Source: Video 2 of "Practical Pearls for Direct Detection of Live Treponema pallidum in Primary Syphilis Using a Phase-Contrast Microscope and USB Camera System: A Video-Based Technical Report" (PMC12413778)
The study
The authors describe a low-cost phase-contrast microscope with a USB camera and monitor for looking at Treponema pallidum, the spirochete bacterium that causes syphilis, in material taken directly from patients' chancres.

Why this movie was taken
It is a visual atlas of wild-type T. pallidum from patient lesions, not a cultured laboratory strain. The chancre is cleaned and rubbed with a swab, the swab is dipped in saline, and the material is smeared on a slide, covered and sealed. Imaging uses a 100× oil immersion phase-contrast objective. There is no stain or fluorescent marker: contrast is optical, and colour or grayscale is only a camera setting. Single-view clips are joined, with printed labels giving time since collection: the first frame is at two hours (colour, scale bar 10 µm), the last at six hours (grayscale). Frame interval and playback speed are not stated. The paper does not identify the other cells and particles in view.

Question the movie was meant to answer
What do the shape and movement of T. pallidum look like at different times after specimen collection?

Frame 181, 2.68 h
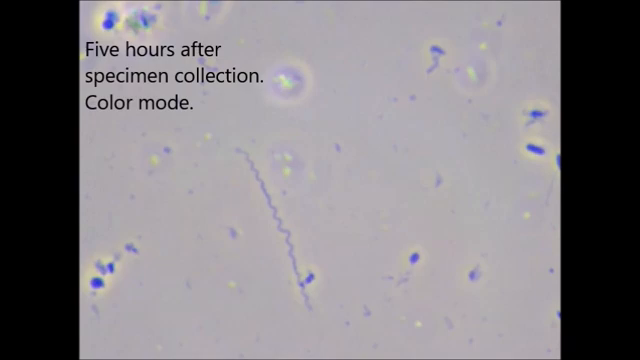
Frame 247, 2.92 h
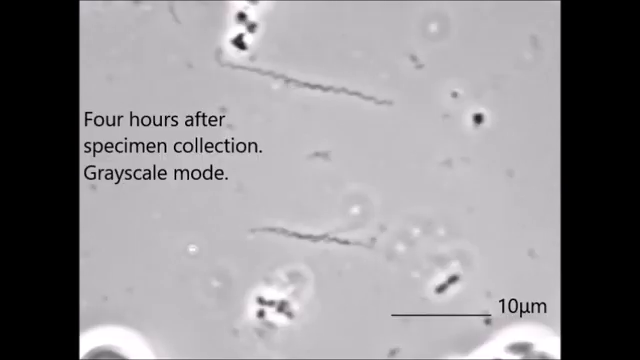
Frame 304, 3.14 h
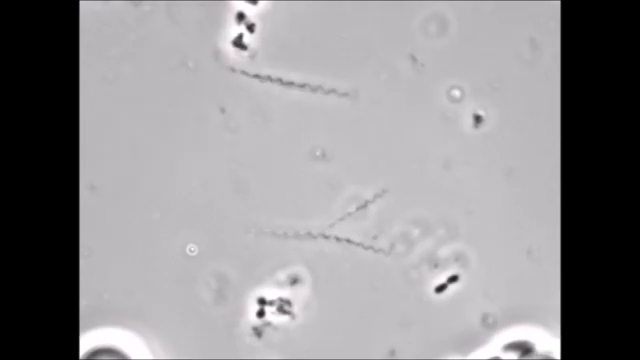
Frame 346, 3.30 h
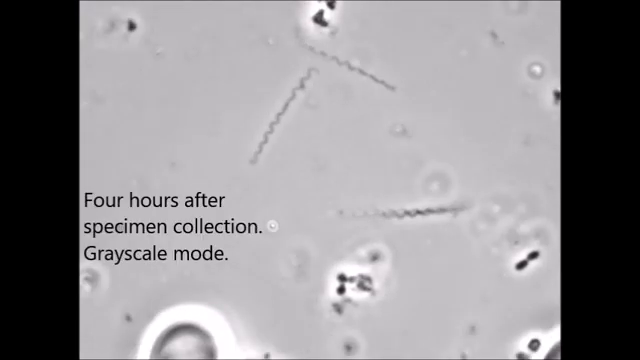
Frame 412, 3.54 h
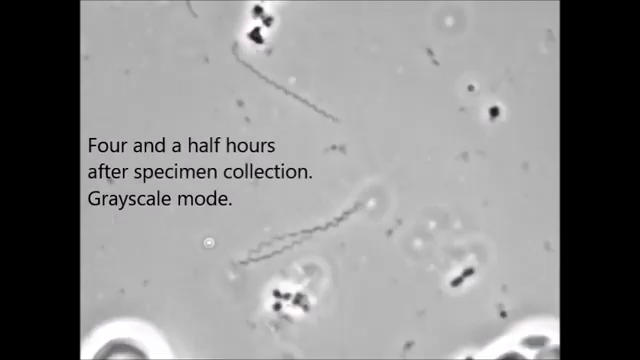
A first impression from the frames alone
An apparent single 18 µm treponeme telescopes to about 10-12 µm, looks doubled, then appears as two cells. Seen: the upper filament's span falls from about 18 µm to about 12 µm over the first clip, with a side tip, a thick stretch and a step in thickness. After a cut in the same field there is a filament of about 10 µm plus a separate wavy cell of about 11-12 µm, their near ends only 2-3 µm apart beside the clump. Inference: two staggered cells may have slid along each other into register and then separated. A less likely but interesting reading is a predivisional cell folding at its midpoint and parting into two roughly half-length daughters. Established: T. pallidum divides transversely and slowly, so division is rare to catch. The separation itself falls in the unrecorded gap.

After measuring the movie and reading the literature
Two overlapping syphilis bacteria slide into register
What looks like one long syphilis bacterium shrinking and then splitting is best read as two ordinary-length bacteria that already overlap at the start: one stays beside a clump of debris while the other slides along it, and after a cut in the film two bacteria lie apart.

Limits first: this is 1 event in 1 clip; the cells' separation was not recorded, and neither contact in depth nor active propulsion could be tested. One measurement goes against simple sliding: by threshold the moving piece shortens from about 11.2 to 8.5 µm.

The first reader saw an upper filament shrink from about 18 to 12 µm, look doubled, and appear as two cells after a cut. The shrinkage is there, inside one uncut clip (frames 245-343) and beside a clump that does not move (<0.7 px). The outer end goes from 18.5 to about 12.8 µm. Some of that is focus, since a faint end stays visible further out.

The starting point is wrong, however. At the first frame the middle is already about twice as dark as its flanks and a second end can be seen within it. At 283-295 two helices cross, one with a free tip on the left, the other with a blunt end on the right. An automatic strand counter resolved two strands in only 12 of 25 printed frames, none among the first six, so the doubling at the start rests on darkness and on the eye.

Folding and sliding differ in how the ends move. In a fold the free tip moves twice as far as the bend. Here the doubled stretch grows leftwards by about 3 µm, from 7.3 to 4.1-4.6 µm, while the outer end moves 5.7 µm by threshold; by eye, with the faint end included, both move about 4 µm. The right edge of the doubled stretch stays near 11-12 µm in focused frames, though it drops to 8.3-9.5 µm when focus is poor (305-313). This fits a stationary cell and a moving one whose right end leaves focus.

The darkness budget agrees. The pair carries 17,293-18,338 units when extended and 16,051-17,213 in two-thirds of the span; the two cells after the cut total 13,841-16,281. They measure 11.6-12.2 and about 10 µm. That they are the same two is inferred. A second group in the field also holds at least two filaments.

Division is not needed, and doubling times of 30-33 h make it improbable here; siblings already separated cannot be told from strangers. The source paper's text and all three figure files do not show this. Tangled clusters are known (PMC6020297); what remains is one filmed example of one cell moving along another. The practical lesson is that an apparent 18 µm treponeme may be two staggered cells.

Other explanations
1. One predivisional cell folding and parting (about 3%). Predicts one layer at the start, then a hairpin with the free tip moving twice as far as the bend. Seen: doubled already at 245; left edge of the doubled stretch moves about 3 µm against about 5.7 µm for the outer end by threshold, or about equal by eye; the opposite ratio. A blunt inner right end stays in place. Published doubling times of 30-33 h (PMC6020297) make catching division unlikely.
2. Recent daughters, already separated or joined by an unseen tether (about 4%). Separated siblings would look exactly like strangers; not testable here. The 4 µm overlap and sliding argue against a short link.
3. Tilt or defocus of one cell (about 1% as the sole cause). Focus really changes and exaggerates the shortening, but does not make a doubled middle, a side tip and two crossing helices.
4. Editing artefact. Cuts at 245 and 345 are real, but the sliding is between them; the jump at 305 is the printed label vanishing.
5. The free cell after the cut came from elsewhere (about 20%). Compatible with sliding; the gap is unrecorded. The darkness match favours the same pair but is not an identity test.

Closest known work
Nearest: PMC6020297 (opened, passages). Same: T. pallidum from culture and rabbit tissue includes 'tangled clusters of 2 to 10 bacteria', with variable lengths from elongation and division. Different: no cell sliding along another in the passages read. Left as new: one filmed example, in patient material, of one cell moving along another.
PMC13720188 (opened, passages): T. pallidum attached by one pole with the other free, reversals, transient self-entanglement. Same: one-end anchoring. Different: on host cells.
PMC7225975 (opened, passages): T. pallidum swims at about 2 µm/s. Not comparable, as playback speed is unknown.
PMC5064287 (not opened; abstract opening): Spirochaeta thermophila cells bend up to 180°, so single-cell folding is real in a spirochete, but the ends here do not fit it.

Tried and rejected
Cut and duplicate-frame check. Clump registration (the debris window gave exact zeros that may reflect the printed scale bar, so it is not used). Kymograph. Relative-threshold edges, too noisy when focus changes; replaced by a fixed threshold. Automatic strand count, insensitive: misses strands visible by eye. Automatic side-tip locator, failed. First free-cell span of 13.6-14.0 µm included the neighbour's end; replaced by 11.6-12.2 µm from a tighter mask, agreeing with about 11.5-12 µm in a check. Span controls failed for two 5 h cells. Literature searches on division, folding, sliding pairs and clumping gave no report of one T. pallidum cell sliding along another; only open-access titles and abstracts are searched.

